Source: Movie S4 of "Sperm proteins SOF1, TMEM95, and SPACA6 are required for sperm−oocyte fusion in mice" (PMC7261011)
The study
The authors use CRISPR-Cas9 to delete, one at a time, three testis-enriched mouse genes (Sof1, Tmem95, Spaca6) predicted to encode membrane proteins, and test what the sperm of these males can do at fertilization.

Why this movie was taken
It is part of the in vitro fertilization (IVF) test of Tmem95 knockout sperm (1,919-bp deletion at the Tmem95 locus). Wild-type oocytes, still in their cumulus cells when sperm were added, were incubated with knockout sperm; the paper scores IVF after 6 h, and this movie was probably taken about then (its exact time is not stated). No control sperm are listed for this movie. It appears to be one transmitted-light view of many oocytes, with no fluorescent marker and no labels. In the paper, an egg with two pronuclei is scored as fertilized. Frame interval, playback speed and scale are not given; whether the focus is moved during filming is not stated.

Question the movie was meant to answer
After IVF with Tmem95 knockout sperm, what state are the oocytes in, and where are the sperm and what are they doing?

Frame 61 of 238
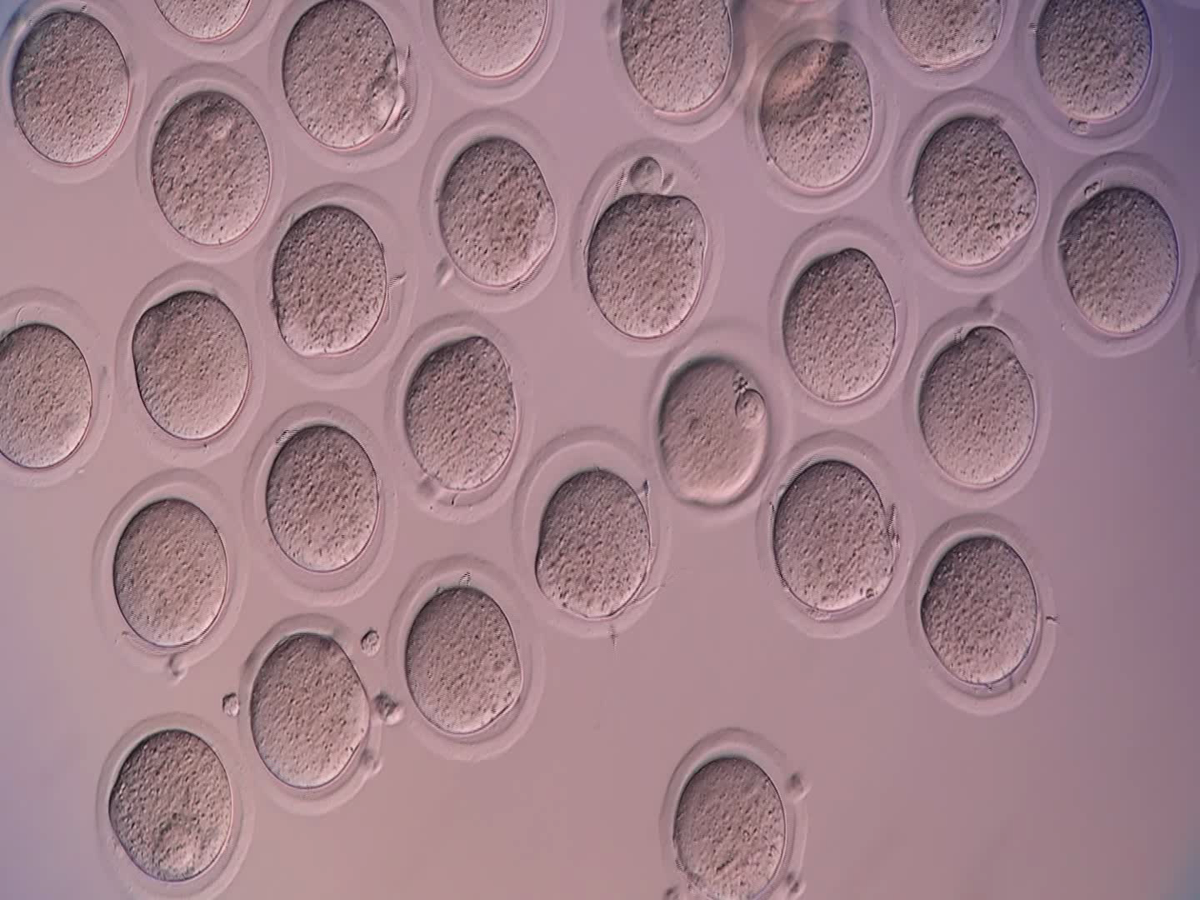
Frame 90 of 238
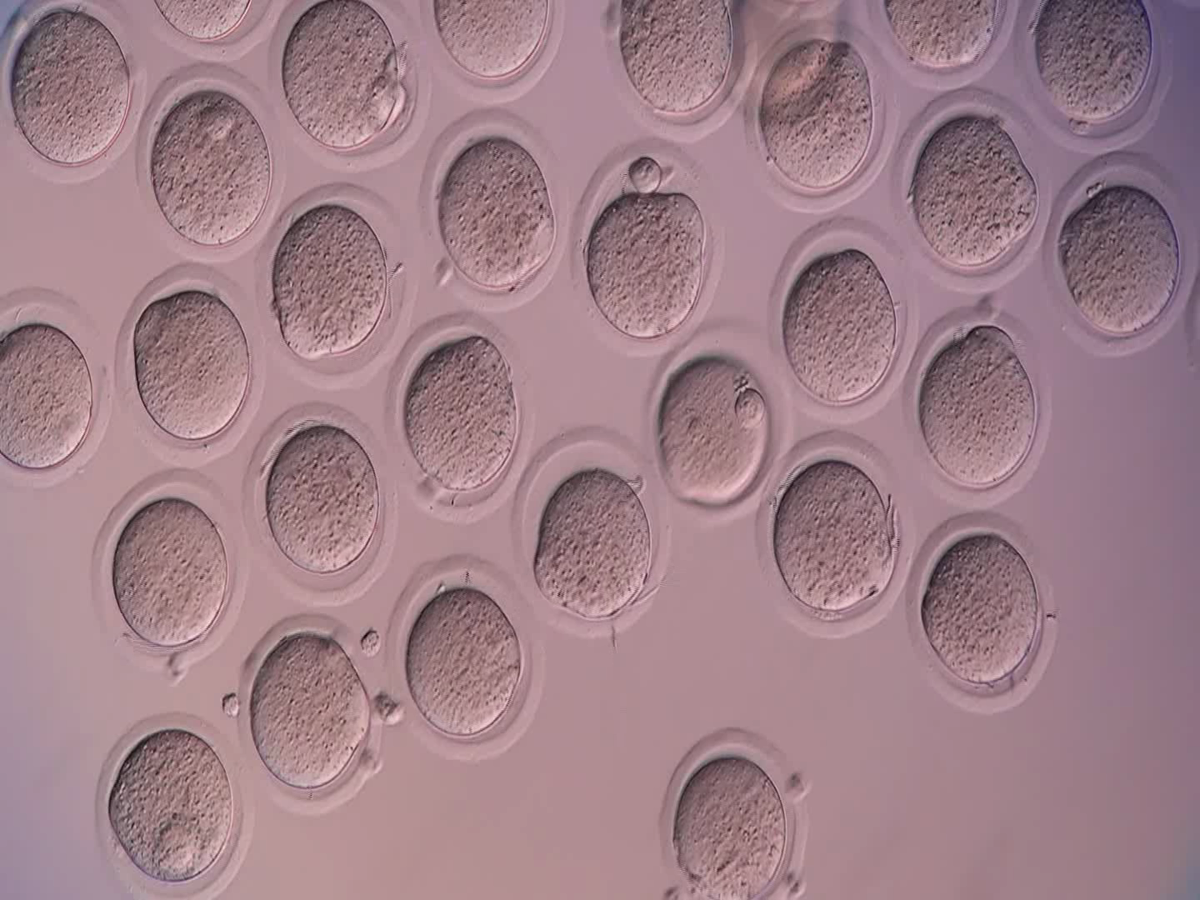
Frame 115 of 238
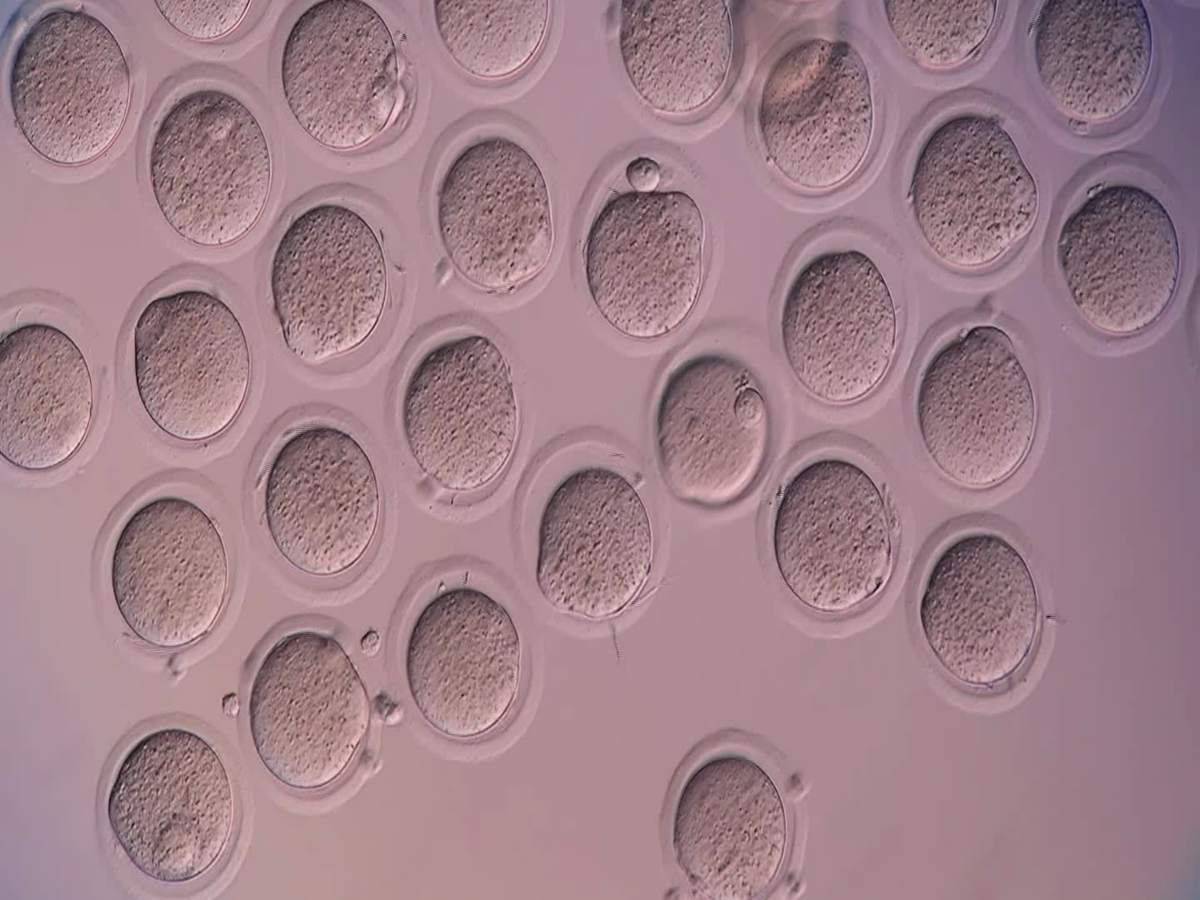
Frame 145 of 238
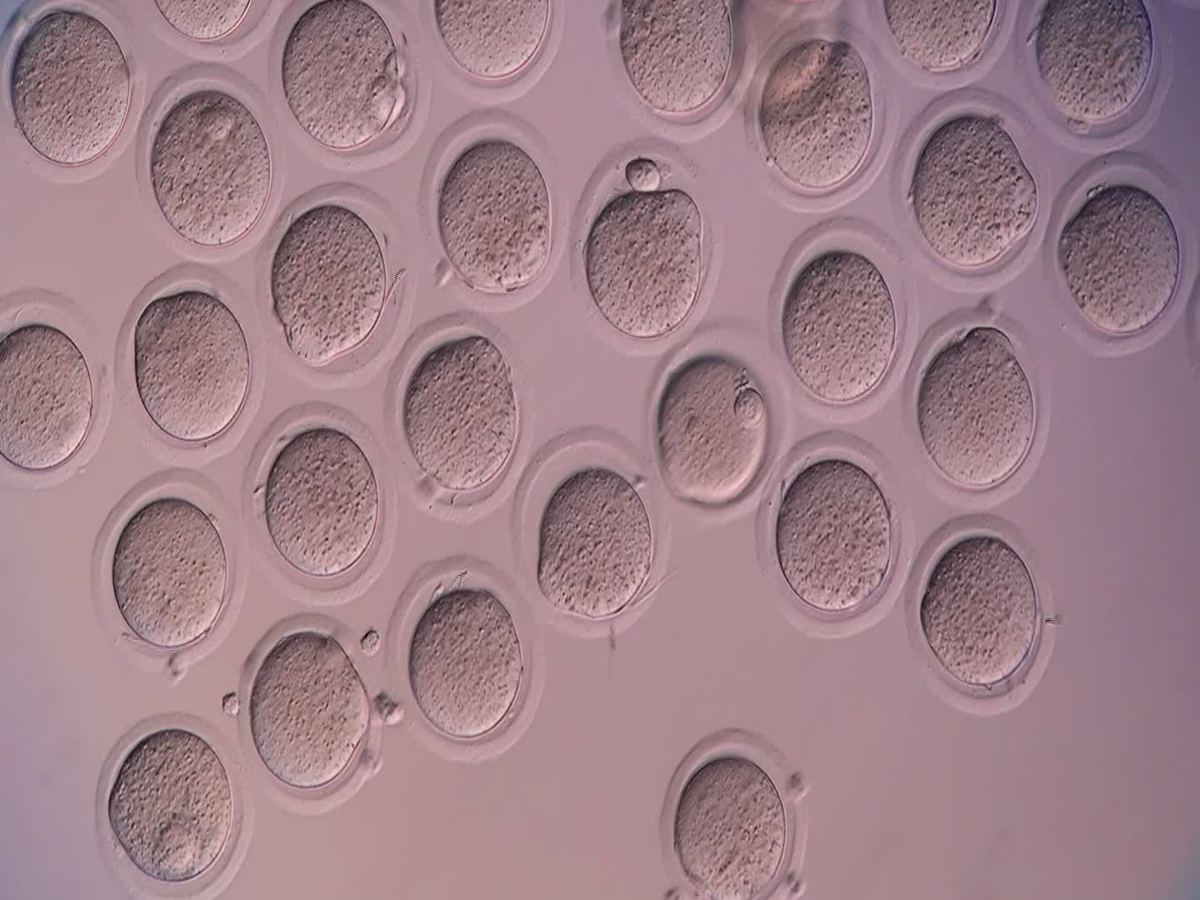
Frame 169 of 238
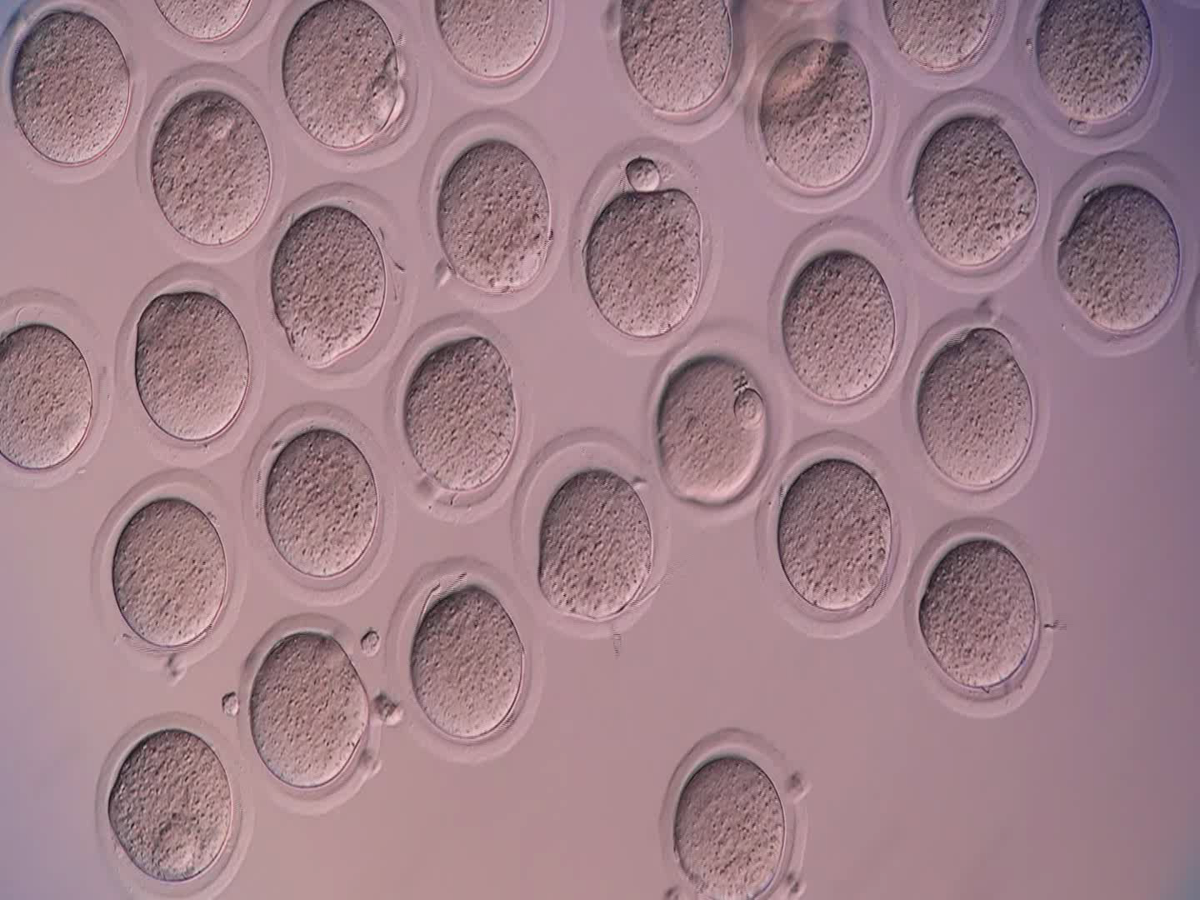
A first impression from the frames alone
Sperm tails keep fixed places at the zona while the egg membrane slides past them. Seen: two tails beside this egg change angle and length, but their outer ends keep the same places at the inner zona while the egg surface moves far beneath them. Inference: these sperm are not carried with the membrane, so their heads are probably not stuck to one patch of it. They may be braced in the zona, for instance with the tail still caught in the penetration slit, while the head or midpiece drives the surface by slipping or repeated contact. This matters because other work reports that Tmem95-null sperm bind the egg membrane, and that bond could be weak or renewable under shear. The heads are not resolved.

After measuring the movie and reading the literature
Egg turns while sperm tails stay at coat
In one mouse egg surrounded by sperm that cannot fuse, the egg turned almost half a circle inside its stationary coat while two beating sperm filaments kept nearly fixed places at the coat; whether their heads slipped on the egg could not be seen.

Three tests that would decide the first reader's idea cannot be made here: no head is resolved on either filament, the membrane has no mark, and there are no control sperm. What remains is a firm observation in one egg.

After IVF with Tmem95-null sperm, this egg turns inside a still coat. Polar correlation of its cytoplasm gives about 175 deg in the movie and 138-146 deg in frames 61-238, in three rings, while the field moves by less than a pixel. It is 1 of 7 eggs measured here that turned more than 25 deg; another turned 23 deg in the opposite sense. Both filaments above it keep their bases while the granules stream past. Filament 1 has SD 2.4 deg and slope -0.03 against rotation. Filament 2 appears near frame 57; its automated end measure drifted by about 10 deg through contamination, so its fixity rests on the kymograph and strips.

That the sperm are held at the zona is a good inference; how is open. A tail in its penetration slit fits a neighbouring egg, where a shaft crosses the zona and beats outside. But nothing beats outside at filament 1, and filament 2 is thickest on its zona side, as expected if a head were lodged there.

That the heads are not stuck to one patch is neither shown nor excluded. On the same egg one active rod travelled with the cytoplasm for about 100 frames (slope 0.88, a lag of about 9 deg), with flagellar activity trailing to a fixed zona place. If it is a head, a held tail and a bound, carried head coexist. An earlier rod there stayed put in frames 40-60 while the egg turned, and filament 2 shortened late while the egg still turned; both point the other way.

In the Spaca6-null movie 1 of 12 eggs turned about 20 deg with a filament pair held at the zona. This weak repeat gives no reason to tie the behaviour to Tmem95.

The passages read in the source paper, its Fig. 3 and the SI search give perivitelline accumulation and normal binding counts, not these dynamics. Flagellum entrapment in the zona with hopping or sliding heads is described for wild-type sperm, and sperm-driven egg rotation is known. New here is one measured example of the vitellus turning under zona-held filaments of fusion-deficient sperm.

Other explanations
1) Heads lodged at the inner zona, tails beating inward, about 30%. For: zona-side part of filament 2 has contrast 88-97 grey levels against 41-52 further out, edge separation 3.5-4 against 3 px (4 px again at 220 deg), about 15 deg long, roughly head-sized if the egg is about 72 um (assumed); nothing outside. Against: DIC contrast depends on orientation, and a midpiece would look similar.
2) The end is only where the filament leaves focus, about 20%. For: most of each flagellum is unseen; filament 2's base is inside the zona edge. Against: the place persists while the egg bulges and turns.
3) Heads bound to the membrane and carried while tails slide in through fixed slits. For: the travelling rod with activity back to a fixed zona place; filament 2 lengthens downstream to about frame 183. Against: filament 2 then shortens while the egg still turns, and 140 deg would need close to a whole tail length. About 15% for the two filaments over the whole time, about 60% for the rod while tracked. This can hold together with a tail in a slit.
4) Drift, splice or whole-egg motion: excluded by still zona, field and a still neighbour.

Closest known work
Nearest: PMC12894720 (opened). Wild-type mouse sperm entering the perivitelline space keep the flagellum trapped in the zona while the head wipes, hops and does push-ups on the oolemma; weakly adhering heads slide. Same: zona-held flagellum. Differs: wild-type sperm with heads resolved; no fusion-deficient sperm and no vitellus turning under held tails in the passages read. Left as new: one measured example, in fusion-deficient sperm, of the vitellus turning about 140 deg under held filaments. PMC5335560 (opened): IVF mouse eggs rotate mostly counterclockwise (32 of 38), driven by sperm on the zona; turning inside a still zona not seen in the passages read. PMC4990900 (opened): flagellar modes move heads on zona-free eggs; adhesion usually holds. PMC7295574 (opened): Tmem95-null sperm lie in the perivitelline space against the oolemma and bind normally; fixed z-sections. PMC9040664 (opened): egg rotation by zona-inserted sperm mentioned only.

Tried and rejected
Wrong egg first (x 597, y 545): it rocks about 15 deg and returns. An early rotation estimate there used a wrong centre and was replaced. A Cartesian end tracker for filament 2 hit its window edge and was dropped; the polar version is contaminated. Test that filament 2's leading tip is carried by the surface: it advances faster, then shortens, so no. The rod tracker jumps to the static tail patch after about frame 187; rod identity as a head is inference. Rotation direction is not a general feature: one egg in this movie turned +23 deg the other way.

